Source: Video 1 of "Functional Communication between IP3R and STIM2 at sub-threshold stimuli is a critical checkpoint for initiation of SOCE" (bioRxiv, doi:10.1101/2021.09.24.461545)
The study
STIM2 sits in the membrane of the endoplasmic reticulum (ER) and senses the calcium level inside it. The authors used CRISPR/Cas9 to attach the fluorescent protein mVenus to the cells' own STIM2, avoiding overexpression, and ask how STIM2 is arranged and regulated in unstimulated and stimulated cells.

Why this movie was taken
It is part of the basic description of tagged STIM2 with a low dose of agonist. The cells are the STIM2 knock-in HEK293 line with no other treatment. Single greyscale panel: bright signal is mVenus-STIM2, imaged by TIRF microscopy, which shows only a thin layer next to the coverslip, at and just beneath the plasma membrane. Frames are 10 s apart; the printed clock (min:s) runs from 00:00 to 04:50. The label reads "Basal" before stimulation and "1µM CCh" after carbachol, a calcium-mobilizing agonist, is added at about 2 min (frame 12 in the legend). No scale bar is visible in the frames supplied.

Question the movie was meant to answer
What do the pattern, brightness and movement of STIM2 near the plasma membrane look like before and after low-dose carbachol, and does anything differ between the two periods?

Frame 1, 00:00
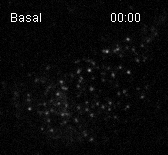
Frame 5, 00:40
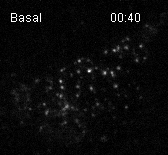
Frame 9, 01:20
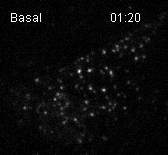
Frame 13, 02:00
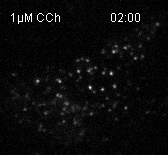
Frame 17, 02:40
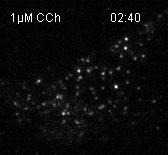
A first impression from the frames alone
One long line of STIM2 sites seems to exist throughout, and the late column of three is one part of it. Seen: the late column is not isolated. Small clusters lie along nearly the same line at 00:00-00:40, at 03:00 (about five sites from the upper-middle cluster down to the centre), at 03:30-03:40, and at 04:20-04:50, when the lower members are clearest. Which sites are bright changes, but the line does not. Inference: an ER tubule held along a fixed track such as a microtubule may carry a string of possible contacts that STIM2 fills in turn. If so, contact positions are set by ER layout, and agonist changes occupancy more than geometry.

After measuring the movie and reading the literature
A column of STIM2 spots fits chance
In one cell, about six STIM2 spots lie roughly in a column before and after the agonist, but this column is no straighter or richer than expected by chance, and it lasts mainly because most long-lived spots in that cell keep their places.

What cannot be tested comes first. The movie has no ER or microtubule marker, so no result here shows what holds a STIM2 spot in place. Everything about the column comes from one cell.

STIM2 senses ER calcium and gathers where the ER meets the plasma membrane. The first reader saw a long, lasting line of STIM2 spots and proposed an ER tubule on a fixed track. The spots are there: six sites form a rough column before and after carbachol, and four of the six are detected in at least 25 of 30 frames. The late column of three is therefore not isolated, and drift of about one pixel does not create it.

The claim that they form a special line fails its main test. Taking the late column as the axis, its extension meets 4 further sites in the basal map (2.3 expected, p=0.17) and 3 after carbachol (2.2 expected, p=0.40). The test finds five planted sites 96% of the time but four only 70%, so short chains could escape. Whole-cell scans for rich lines agree, but are weak for six sites.

The line seems fixed because sites recur generally: 72% of 87 persistent basal sites reappear after carbachol, against 17% by chance. Agonist changing brightness more than position is compatible with this, in this one cell, but is not a property of the line.

Some results point the other way. After carbachol the cell holds 57 five-site lines against 41 expected; with sites kept inside the footprint the expectation is 47 and p=0.027, and four other settings show no excess. The column's flanks are emptier than the column. In the paper's Fig. S4F/H, one cell shows a STIM2 strand and later a curved row of clusters in the same region. Rows on ER strands may therefore exist, and I lowered my confidence accordingly. In the same figure, the one line scan shows rod-like STIM1 and STIM2 mostly offset.

None of four other movies shows clear excess alignment; one apparent row touches printed text. Stripes in video 2's projection coincide with a sliding cell edge.

The paper reports persistent clusters on ER and an agonist-driven rise in immobile ones, and pre-marked contacts are known for STIM1 (PMC5823543). Nothing established here is new beyond that.

Conclusion: spots confirmed, special line not, tubule-track reading unsupported and mechanism untested. An ER marker at one frame per second would settle whether short rows are real.

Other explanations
(a) One ER tubule on a microtubule carrying the whole string (about 7%). For: the paper shows STIM2 clusters on ER (Fig. 1E-F), and Fig. S4F/H suggests in 1 cell that a STIM2 strand at 3/4 min becomes a curved row of clusters at 6/7 min. Against: alignment at chance; in the empty stretch y 97-104 the axis is no brighter than its 3-px flanks (basal 11.0 vs 12.2 and 9.7; CCh 12.0 vs 12.4 and 12.3), though bare ER may be too dim; step sizes along and across are similar (0.76, 0.71 px); neighbour correlations run from -0.33 to 0.47 without consistent sign. In Fig. S4D the rod-like TK-STIM1 (perhaps microtubule-associated, my inference) and STIM2 peaks are mostly offset, on one line scan. 

(b) A short stretch of ER strand holding two to four lower members, y 87-94 and neighbours (about 12%). For: close spacing, late brightening, Fig. S4F/H. Tests miss 4-site chains in 30%. 

(c) Drift, projection or codec artefact (about 3%). Drift is only about 1 px. Maximum projection is unsafe: video 2's stripes lie where the cell edge slid by -13 px in y. 

(d) Sites filled 'in turn': not seen; 4 of 6 column sites are detected in 25 or more of 30 frames, and mainly (94,77) and (108,78) switch.

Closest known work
Nearest opened: PMC5823543 (passages): GRAMD2a pre-marks ER-PM contacts later used by STIM1. Same: positions precede depletion. Differs: STIM1 with overexpressed tether, no lines. After this paper and the source, nothing established here is left as new. 

PMC5686115 (passages): STIM1 puncta form beside immobile IP3 receptors; 7% of IP3R puncta move directionally. Differs: not STIM2, no strings. 

PMC7958290 (passages): about 50% of STIM1 puncta in depleted cells precede depletion. 

PMC8602801 (passages): STIM1 trafficking, not aggregation, needs microtubules; reviews conflicting studies; STIM2 showed no obvious aggregation with thapsigargin. 

Search lists only: PMC8302619 (KRAP, IP3Rs and actin), PMC7090928 (STIM1-EB tip attachment). The search index was limited to openly licensed papers.

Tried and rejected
First strip null without minimum spacing inflated the null and found a planted 9-site line in only 13%; replaced. Plain jitter lets sites leave the cell, lowering line counts; the footprint-confined null corrects this and shrinks the CCh excess. Maximum projection rejected because edge sliding in video 2 draws stripes. Video 3's row rejected as label text. Detection positions modulo 8 are mildly uneven, without an 8-px comb in the column.

